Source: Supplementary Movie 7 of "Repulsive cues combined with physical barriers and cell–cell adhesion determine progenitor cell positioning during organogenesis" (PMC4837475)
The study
The authors film primordial germ cells (PGCs) in living, anaesthetised zebrafish embryos after the cells have reached the region where the gonad develops, and study what determines where they stay.

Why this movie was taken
It follows one PGC (asterisk) surrounded by other PGCs near the developing gut, in a 25.5 hpf embryo; no mutation or knockdown is stated. It is a companion to a movie of a PGC next to the gut. Colours are reassigned: green is Lifeact-Ruby, reporting actin in PGCs; red is EGFP, both farnesylated EGFP marking the PGC Golgi (used as a marker of the cell back) and the sox17:egfp transgene marking the gut (large red area on the right at the start). SiMView light-sheet microscopy, single panel, dorsal view, anterior up. The printed clock (h:min:s) runs from 00:00:00 to 01:10:50. Scale bar 10 µm. The arrow at time 0 gives the initial migration direction; circles are the authors' annotations of contacts with the gut or another PGC.

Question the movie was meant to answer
How do the actin polarity and movement of a PGC near the gut behave over time when other PGCs surround it?

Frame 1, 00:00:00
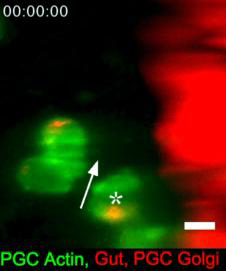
Zebrafish primordial germ cells (PGCs) crawl individually through the embryo to the region where the gonad will form. In earlier migration, they are known to follow the chemokine Cxcl12a and advance by blebbing, with actin and myosin activity concentrated behind the expanding front and the Golgi usually behind the nucleus. Runs alternate with tumbling phases in which polarity is lost and then rebuilt. Here the cells have arrived, so the question is what confines cells that may still be motile. The gut and neighbouring PGCs could act as passive obstacles, as adhesive partners, or as signals that make a cell re-polarise; following actin and Golgi through successive contacts may help separate these options.

The marked PGC begins polarised: its Golgi sits at the posterior end and a broad Lifeact-labelled actin zone fills the anterior end, agreeing with the authors' arrow pointing anteriorly and slightly toward the gut. In this plane, a gap still separates it from the sox17-positive gut. Two PGCs ahead of it, farther from the gut, press against each other, and a third lies close behind. The more anterior neighbour carries its Golgi at its anterior edge, so it probably faces the opposite way: these PGCs do not share one common polarity. Movement itself cannot be judged from one frame.

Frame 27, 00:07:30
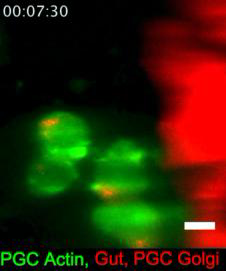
The marked PGC did not hold one stable actin front: Lifeact flared at its rear, then at its front, split after contact, and only then did the body advance. From 00:25 to 02:05 strong Lifeact flanked the Golgi at the rear, without moving it. A sharp anterior band condensed at 01:40, so both ends were briefly actin-rich before any marked contact; the rear signal had faded by 02:30. The front had extended only about 3 µm when, at 02:55, the authors marked contacts at both front corners, with a PGC and with the gut, although a dark gap remains toward the gut in this plane.

By 04:35 a new actin focus stood at the rear, on the side away from the gut, and the anterior band then broke up. The Golgi stayed posterior but moved about 6 µm forward after 05:00, so the cell body advanced while polarity was split. The dim dome now ahead of the anterior actin may be a bleb.

The later split fits contact destabilising the front, but the earlier rear flare shows that actin can gather at the rear without a marked contact, which favours spontaneous instability. The contacted neighbour also built actin on the side facing this cell, opposite its own Golgi, supporting its inferred opposite polarity.

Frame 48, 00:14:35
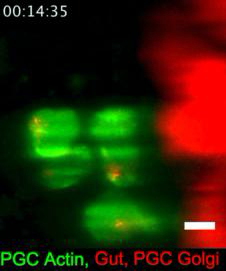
The marked PGC resolved its split polarity by rebuilding an anterior front, which the authors label as new at 09:35, and then advanced between the neighbouring PGC and the gut. The rear Lifeact focus faded by about 11:40, while actin gathered in a lobe growing beyond the former anterior band. This lobe pushed about 10 µm anteriorly, mostly after 10:00, while the Golgi followed by about 6 µm. The cell therefore elongated, probably by protruding first and pulling its rear up afterwards. The lobe grew from the earlier dome, so that dome was an early stage of the advance; whether it was a true bleb remains unclear.

Contact here did not force a reversal: the Golgi stayed posterior, perhaps preserving a directional bias. Free space ahead may also have favoured this direction.

The contacted neighbour kept strong actin against the PGC posterior to it but barely moved, so polarity alone does not ensure displacement; physical blocking or adhesion could explain this.

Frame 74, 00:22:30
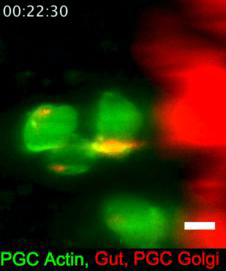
The marked PGC pulled its rear up behind the advancing front, but its actin polarity split again around new contacts. At 15:50 Lifeact was concentrated along the anterior front, and the authors mark contacts with the gut at its anterior corner and with a PGC on its posterior side, away from the gut. That second contact formed as an actin-rich extension from the border of the two neighbouring PGCs reached across to the marked cell, so the neighbours helped to make it. By 18:45 actin occupied both of these regions (double-headed arrow), although some at the PGC contact may be the neighbour's. This second contact-then-split sequence is consistent with contact-induced repolarisation, though spontaneous tumbling remains possible.

The front gained about 5 µm while the Golgi moved forward about 8 µm, fastest after 18:45, so the elongated cell shortened, supporting protrusion first and retraction later. From 20:00 intense Lifeact overlapped the flattened Golgi, and the anterior focus had faded by 22:30. Because this rear actin built up while the Golgi was still moving forward, contraction of the rear is its likeliest role; the Golgi has not reversed.

The farther posterior PGC shifted several micrometres toward the gut, whereas the anterior neighbour again stayed largely in place.

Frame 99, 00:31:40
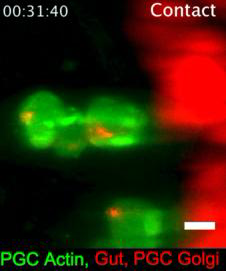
The marked PGC lost its anterior front, rounded up, and moved its actin from the flank facing the other PGCs to the flank facing the gut instead of running posteriorly. Its front drew back about 4 µm by 27:55 while the Golgi did not move posteriorly, so the rear Lifeact did not drive a reversal, which makes contraction or an abortive front more likely. Between about 23:45 and 25:25 a Lifeact focus stood on the flank facing the wedging PGC, then faded.

The gut-facing side next bulged about 4 µm between 27:55 and 29:10, already rich in actin, and at 29:35 the authors mark gut contact there. Here protrusion preceded and probably made the contact. Within two minutes this zone weakened and a stronger focus stood at the posterior, gut-side corner. The Golgi was left on the side away from the gut, mainly because the body widened past it, so the polarity axis tilted with little net travel; at 31:40 every cell shifted together by about 2 µm, so the Golgi's last step is partly specimen movement.

The second marked contact is with the PGC that advanced about 8 µm, Golgi at its rear, and wedged between the marked cell and the anterior neighbour. That neighbour's Golgi had also swung away from the gut. Crowding probably limits escape on this side.

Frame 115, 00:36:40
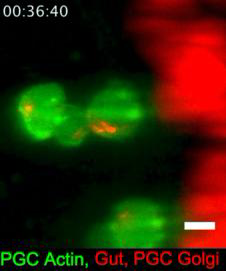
The marked PGC shifted its actin from the posterior gut-side corner to the middle of its gut-facing side, while a new lobe began to expand anteriorly. The posterior Lifeact focus dimmed by 32:30, flickered back at 33:20 and was gone by 34:35, making it another short-lived front. At 34:35 the authors mark contacts with the gut and, on the opposite flank, the wedged PGC; Lifeact was bright at both, with a band across the cell between them. Actin at the PGC contact could belong to either cell. This resembles the earlier contact-associated splits, but contact and actin appear together, so cause remains unresolved.

The dim anterior lobe gained roughly 3–4 µm beyond a small shift shared by all cells at 32:30, whereas the Golgi hardly advanced and stayed posterior. This again suggests protrusion before rear retraction, probably with little actin at first.

The farther posterior PGC extended a thin spike toward the gut at 32:55, then had actin along its anterior edge by 33:45, with a gut-facing focus returning by 36:40. Gut-directed probing followed by repolarisation may therefore not be unique to the marked cell.

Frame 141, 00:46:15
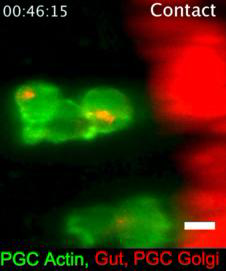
The marked PGC made a second anterior run attempt that failed: its lobe reached about 7–8 µm farther by 39:35–40:00, shrank by 40:25 and was gone at 41:15, leaving a rounded cell. Its gut-facing side behaved similarly, drawing out toward the gut at 38:45–39:10 with a Lifeact focus at its tip, then withdrawing about 5 µm by 41:15. The Golgi shifted only about 4 µm anteriorly, so protrusion was not converted into a matching advance, unlike the first run. The lobe headed into apparently open space, so neighbours did not obviously stop it; weak adhesion or lost polarity is possible.

The authors mark contact with the wedged PGC from 41:15. Lifeact then built up at the corner facing that cell, beside the Golgi, and persisted to 46:15. The lobe began to collapse before this mark, and the two cells already lay side by side while it grew, so the marked contact may have guided the later actin but is not clearly what ended the run. Either cell may own this actin.

Intense actin also filled a posterior lobe at the anterior neighbour, which may later include the wedged PGC's front, opposite its Golgi. Near the farther posterior PGC, a dim extension grew away from the gut, either its reversal or another cell.

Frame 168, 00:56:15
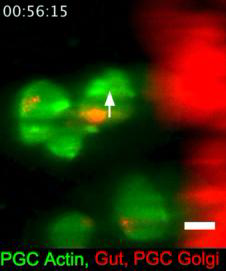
The marked PGC ended its long contact phase by abandoning the actin at its contact with the wedged PGC and building a new anterior front. The contact-side Lifeact had shrunk to one posterior corner focus by about 49:35 and was weak by 53:45, when actin appeared along the gut-facing edge, which bulged briefly, and in an anterior lobe. By 56:15 actin filled that lobe, about 4 µm ahead of the former edge, and the authors' arrow marks the new direction. The Golgi stayed posterior without advancing, again suggesting protrusion before rear retraction.

The wedged PGC, whose Golgi now lies beside the marked cell, apparently extended an actin-rich posterior lobe. Both contacting cells thus protrude away from their interface, consistent with contact-induced repulsion, although the contact had lasted many minutes first. The anterior neighbour instead built actin toward the gut and the marked cell.

The extension near the farther posterior PGC was probably another cell: two bodies separated by 52:05 with Golgi on facing sides. Daughters of a division would also face away from each other, but the gut-side body kept its size, which argues against division.

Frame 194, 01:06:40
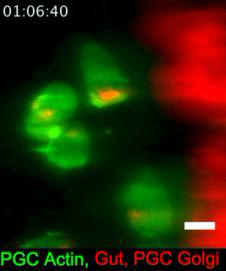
The marked PGC completed an anterior run and separated from its neighbours, first protruding and then hauling up its rear. Its front gained roughly 10 µm, mainly by 01:01:15, while a Lifeact band stayed at the base of a dim lobe ahead, as expected for a bleb. The front then stalled and the anterior actin faded. Lifeact began to brighten around the rear Golgi at about 01:01:40, and the Golgi made most of its roughly 7 µm anterior shift after 01:02:55. The rear actin thus rose just before the rear moved and still cupped the Golgi at 01:06:40, which points to rear contraction rather than reversal.

The wedged PGC rounded out into its posterior lobe, which had front-edge actin until about 01:01:15, and its Golgi trailed anteriorly. A dark gap opened between it and the marked cell, strengthening the case for contact-induced repulsion, although ordinary run timing could also produce this.

The anterior neighbour made repeated short-lived actin foci toward the marked cell, again with little travel. Intense actin appeared at its border with the wedged PGC at 01:06:40, but its owner is unclear.

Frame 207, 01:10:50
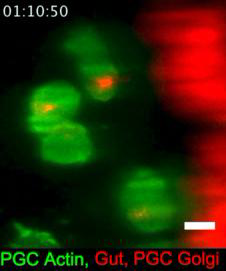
The marked PGC kept migrating as the movie ended, renewing its anterior front and veering slightly away from the gut, as the authors' arrow shows. Lifeact cupping the Golgi faded by 01:08:20 while a weak focus formed at the front; the Golgi stayed posterior and advanced about 4 µm, supporting rear contraction over reversal. The dim front reached roughly 5 µm farther, and a narrowing behind it probably separates a new protrusion from the cell body.

The anterior neighbour built an intense actin focus toward the marked cell, bright from 01:08:20 to about 01:10:25 and gone by 01:10:50, without travelling. The wedged PGC stayed against it, so contact does not always separate cells. The farther posterior PGC formed an anterior actin band opposite its Golgi, but barely moved.

PGCs near the gut therefore remain capable of polarising and moving. Repeated changes of polarity could confine them without arresting motility, but one marked cell cannot show whether contacts or spontaneous tumbling cause those changes.

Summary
Primordial germ cells (PGCs) that have reached the gonad region remain motile: they build an actin-rich front, advance, lose polarity and rebuild it. The marked PGC began with its Golgi at the rear and actin anteriorly (00:00), flared actin at the rear from 00:25 to 02:05, and condensed an anterior band at 01:40. After contacts marked at 02:55, its actin split between two sides (04:35). It then rebuilt an anterior front (09:35) and advanced between a neighbouring PGC and the gut by 14:35. New contacts at 15:50 were followed by another split (18:45).

From about 23 to 53 minutes its actin moved among the rear, PGC-facing flank, gut-facing side and anterior lobe, with much less progress. An anterior lobe collapsed between 40:00 and 41:15. A new front by 56:15 carried the cell anteriorly, away from its neighbours, until 01:10:50. Front extension usually preceded Golgi advance.

The Golgi ended roughly 40 µm farther anterior in the field, but the anterior neighbour also shifted about 11 µm that way, the gut outline moved, and every cell jumped together at 31:40 and 32:30. Net travel past the neighbour was therefore nearer 30 µm. Neighbouring PGCs repolarised too but travelled less.

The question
The movie answers this partly. It describes the behaviour clearly: actin polarity is repeatedly lost, split and rebuilt, and movement alternates between runs and pauses. Splits followed marked contacts at 02:55–04:35 and 15:50–18:45. The front at 56:15 pointed away from the contacted PGC, and the cells had separated by 01:06:40. These fit contact-induced repolarisation.

Other episodes do not show contact coming first. Rear and front actin coexisted at 01:40–02:05, before any marked contact; an actin-rich bulge preceded the gut contact at 29:35; contact and split actin appeared together at 34:35; and the lobe began collapsing before the contact marked at 41:15. In the authors' companion movie of a PGC with no contacts, that cell also turned through a wide loop, so contact is not required for turning. Elsewhere, PGCs meeting the notochord lose actin on the contact side and form a front opposite it [PMC8260996]; here the first new front again pointed anteriorly, and actin often stood at the contact, so simple reflection does not describe every episode.

Gut and PGC contacts often coincided, so their effects cannot be separated. The cell advanced along the gut without visibly crossing it, which suggests confinement without arrest but does not prove it.

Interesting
1. The marked PGC's Golgi stayed largely posterior through several actin splits, despite ending on the side away from the gut around 31:40. It may preserve directional memory or simply trail the cell body. In PGCs, the microtubule organising centre moves to the rear late and appears to follow the forming axis rather than set it, and actin flow carries the Golgi rearward [PMC8260996], which favours trailing. Persistence is fairly clear; function is speculative. Displacing or ablating the Golgi during a split could test whether the next front changes direction.

2. Lifeact surrounded or overlapped the rear Golgi in three episodes: 00:25–02:05, from 20:00, and from 01:01:40. The last two accompanied rear advance, suggesting contraction; the first did not move the Golgi, and the second persisted into a pause, so rear actin may not be sufficient for movement. Confidence is moderate. Imaging a myosin reporter and locally inhibiting myosin would test this.

3. The anterior neighbour repeatedly built strong actin toward other PGCs yet moved little, and the wedged PGC remained against it. Adhesion or crowding may override repulsion. Confidence is low because ownership of interface actin is uncertain. Mosaic Lifeact labelling, an adhesion reporter, and removal of one partner would distinguish these explanations.

